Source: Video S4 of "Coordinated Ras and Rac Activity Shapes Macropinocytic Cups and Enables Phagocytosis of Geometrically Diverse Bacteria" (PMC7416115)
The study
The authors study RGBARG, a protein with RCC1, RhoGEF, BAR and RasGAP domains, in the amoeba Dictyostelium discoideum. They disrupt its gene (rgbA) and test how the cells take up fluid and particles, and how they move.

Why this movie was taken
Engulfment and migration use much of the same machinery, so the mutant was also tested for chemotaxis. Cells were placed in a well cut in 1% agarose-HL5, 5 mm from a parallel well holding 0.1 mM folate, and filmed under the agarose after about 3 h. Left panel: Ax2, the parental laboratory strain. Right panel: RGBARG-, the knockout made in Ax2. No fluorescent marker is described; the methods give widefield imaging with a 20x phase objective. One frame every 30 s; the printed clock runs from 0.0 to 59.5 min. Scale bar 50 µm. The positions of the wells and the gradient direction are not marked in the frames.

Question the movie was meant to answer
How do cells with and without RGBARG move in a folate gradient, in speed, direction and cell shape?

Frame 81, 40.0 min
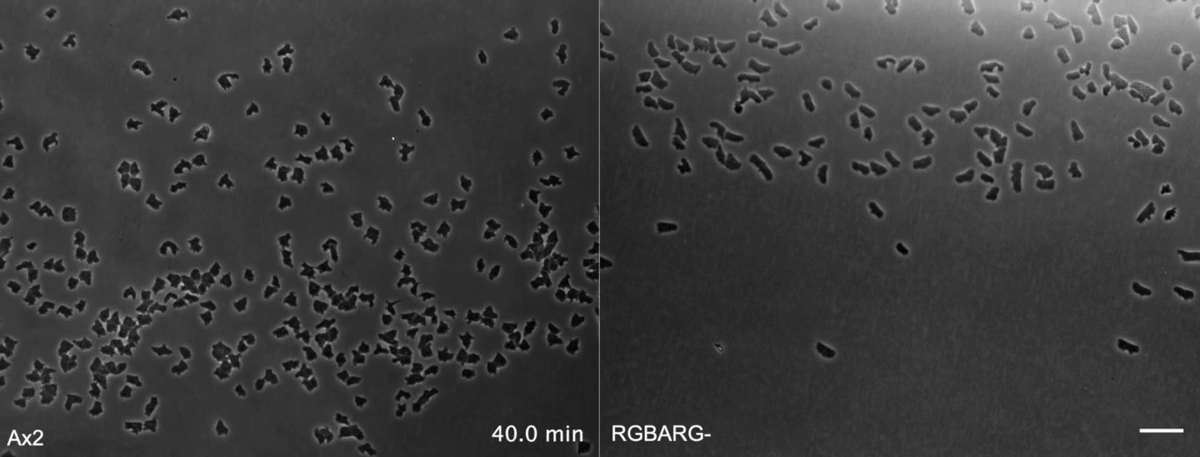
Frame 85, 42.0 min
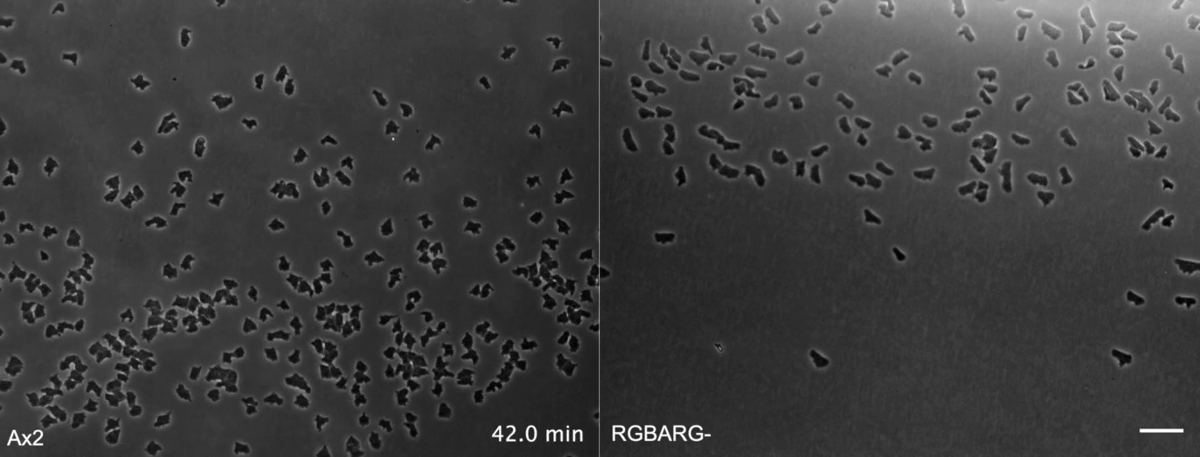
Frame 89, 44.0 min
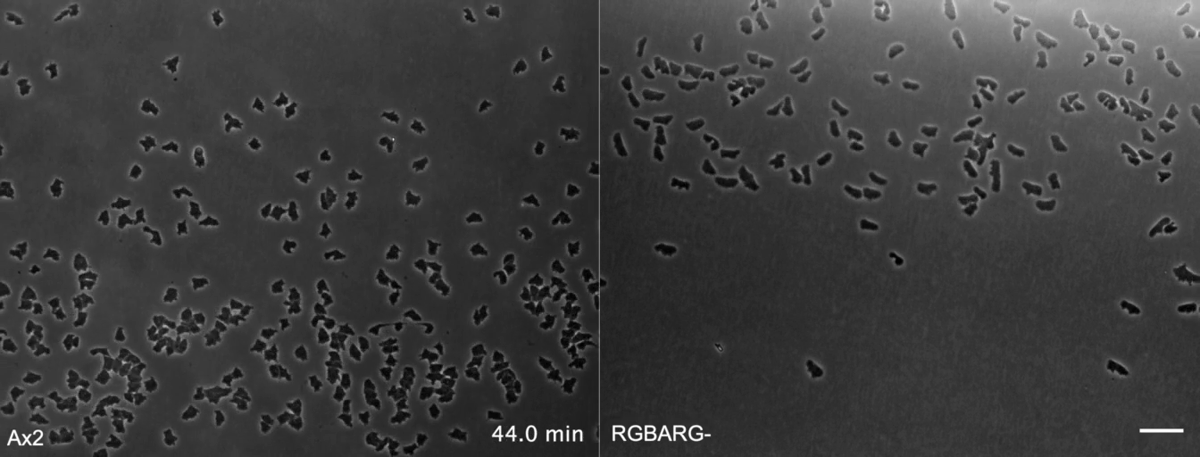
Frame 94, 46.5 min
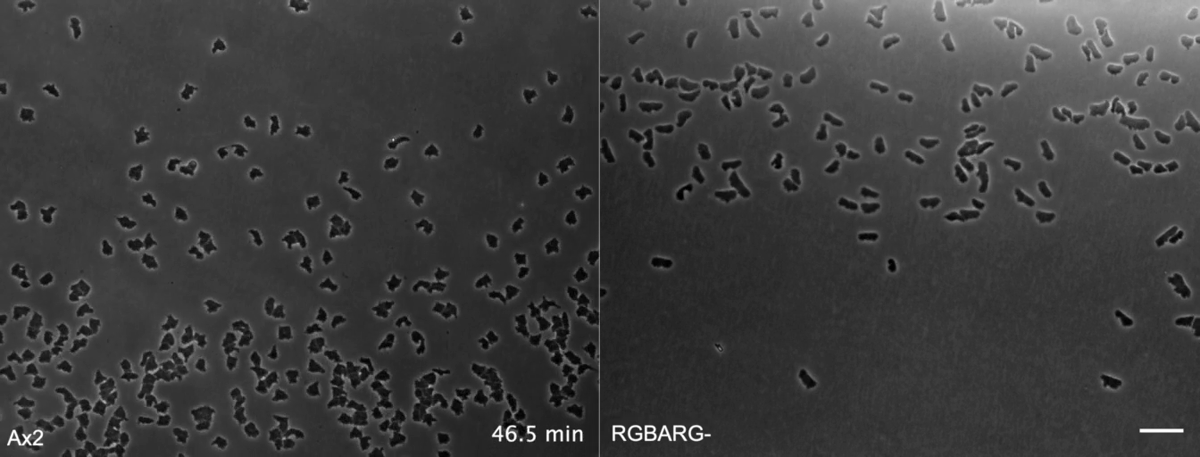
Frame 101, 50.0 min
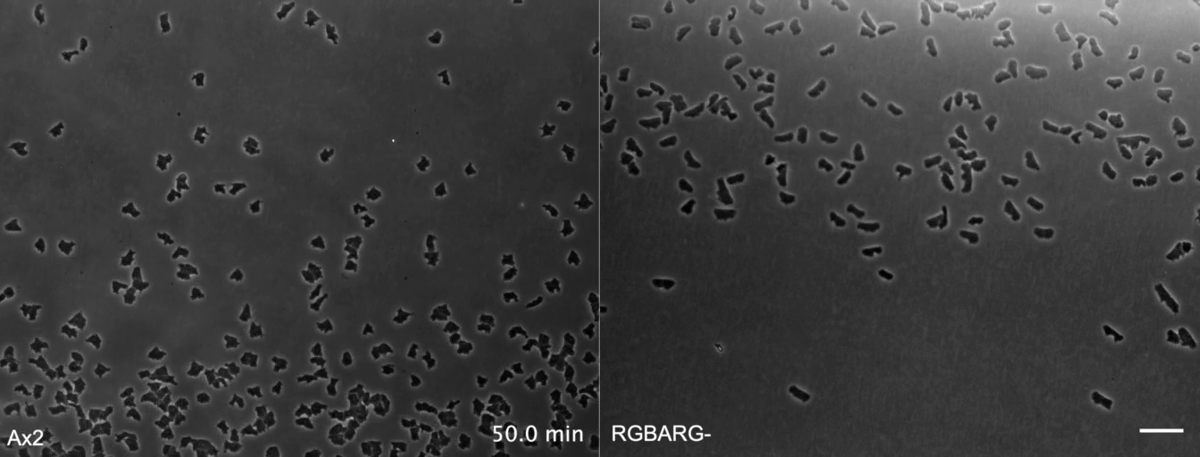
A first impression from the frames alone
A spread, migrating Ax2 cell divides itself with two diverging fronts, after one failed attempt. Seen: the cell (about 190 µm² against a typical 120) stretches to a dumbbell at 39.5 min and recovers, sprouts prongs by 44, forks at 44.5 and becomes two bodies on a bridge by 46.5. The bodies swing back together at 48-49 min, then diverge on a thread that is gone by 55.0. It is never seen to round up, unlike the two dividing mutants. One freed body then moves at normal speed. Known: Dictyostelium can split by traction outside normal mitosis. Inference: a multinucleate cell whose rival fronts won independence. The failed and reversed attempts suggest a contest between fronts, not a timed division.

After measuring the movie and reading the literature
One crawling amoeba splits without stopping first
One oversized normal amoeba following a chemical gradient forked into two cells that crawled apart on a thread, without the stop and rounding seen in an ordinary division in the same panel.

What cannot be tested comes first. Nuclei, a spindle and myosin in the neck are invisible here, so the mechanism is inferred, from one cell.

When Dictyostelium divides normally it stops crawling, rounds up and pinches. One Ax2 cell in this panel does so: it stays within about 2 px over f107-120, becomes almost perfectly round at f114-117 and furrows at f119-120. A mutant behaves alike at f60-74.

The reported Ax2 cell does not. It covers about 190 µm² where the local median is 123 and crawls as one body for at least 13 min. Over the five minutes before forking it moves 12.6 µm/min net, against an Ax2 median of 12.2; its roundness is at most 0.76. It forks at f90-91. Two bodies hang from a bridge, stay 16-18 µm apart until f100, then draw a thread to 51 µm at f110, gone at f111. The tethered pair still advances at 10.5 µm/min. The smaller product crawls at a normal speed for the five steps measured.

Traction-mediated splitting outside mitosis explains this best, at about 60%. Several measurements limit it. Size proves nothing about nuclei: the mutant that divided normally was up to 197 µm². Unequal products do not exclude mitosis: that mutant's daughters measured 59 and 84 µm². Interior brightness is intermediate, reaching the range of touching cells in some frames, so two overlapping cells remain possible. The cell slowed to 6.6 µm/min around f78-80. The control for Ax2 is a single division.

The first reader's sequence is confirmed. The 'contest between fronts' is not shown. The f80 dumbbell could be a stuck tail, and a mutant dumbbell recovered without splitting. The swing together at f97-99 is about 2 µm. A second Ax2 pair on a beaded thread may be late mitotic daughters, so this stays one event. The one other movie opened showed none, but it is too short to judge.

The paper uses this movie for speed, accuracy and front shape; its text passages and Figure S1 mention no splitting. Figure 2 was not opened. Cell-cycle-independent traction splitting is known in large myosin-II-null Dictyostelium and has been modelled as competing leading edges. What is left as new is narrow: one parental cell apparently doing it while following folate. Nuclear and myosin II labels in the same assay would settle it.

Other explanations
1. Late traction split after a failed or regressed cytokinesis off-field: about 15%. For: extra size; the cell's history before f64 is unseen. Against: crawls as one body for at least 13 min. Would still be a split uncoupled from mitosis in time.

2. Two cells stuck or overlapping from the start: about 12%. For: lobes at f66-69; interior values of -12 to -23 at f64-69 and -15 at f84 and f90 overlap those of touching clumps (median -9, 25th percentile -16, 5th -26); a membrane tether could mimic the last stage; bridge continuity at f99-101 not measured. Against: most values at f75-91 are -18 to -27, no steady seam is visible while shape changes freely, and a broad dark bridge thins at f91-96.

3. Ordinary mitosis without visible rounding: about 10%. For: flattening under agarose could mask rounding; only one clean Ax2 control; 30 s frames. Against: 12.6 µm/min net and roundness at most 0.76 before the fork, against arrest and 1.05 in the control.

4. Artefact or splice: about 2%. Smooth motion through every frame argues against it.

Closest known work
Nearest: PMC5735089 (opened in passages). It says large multinucleate myosin-II-null Dictyostelium from suspension, placed on a surface, split by traction-mediated cytofission, unrelated to the cell cycle and often in interphase. Same: crawling apart outside mitosis. Different: here one cell of the parental strain Ax2, in a folate gradient, nuclei unknown. Left as new: only that setting.

PMC2645504 (opened in passages): model of several leading edges tearing a cell apart, citing cells lacking myosin II plus AmiA or coronin. Same: rival fronts. Different: model and mutants.

PMC7349700 (opened in passages): fused multinucleate cells with unilateral furrows. Different: mitotic.

PMC12824319 (opened in passages): giant AX2 cells that keep chemotaxis; passages returned report no splitting.

PMC8727941 (opened in passages): multinucleate mutant; discusses traction-mediated cytokinesis.

Recalled only: the 2020 study of cortical waves driving fission of Dictyostelium. Searches 22 and 36 did not retrieve it, so it is untested and could reduce the novelty further.

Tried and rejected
Bridged-pair census: missed the target because threads break the mask, so no rate of splitting is claimed. Stationary-cell detector: recovered the mutant division and found one clear Ax2 division; a possible second Ax2 division at (459,318) was crowded at f69-72 and is not used. Unequal product area as evidence against mitosis: dropped, because the mutant's mitotic daughters also measured 59 and 84 µm². Large size as evidence of several nuclei: dropped for the same reason (pre-division mutant up to 197 µm²). Interior brightness: intermediate, so it weakens rather than excludes two overlapping cells; f70-74 values are contaminated by a neighbour merged in the mask. Second Ax2 tethered pair: carries a central bead, may be late mitotic daughters, identity through the crowd uncertain. Nuclei not resolved. Not run: fate of the other large Ax2 cells, and a bridge intensity profile at f97-101; the call budget ran out.

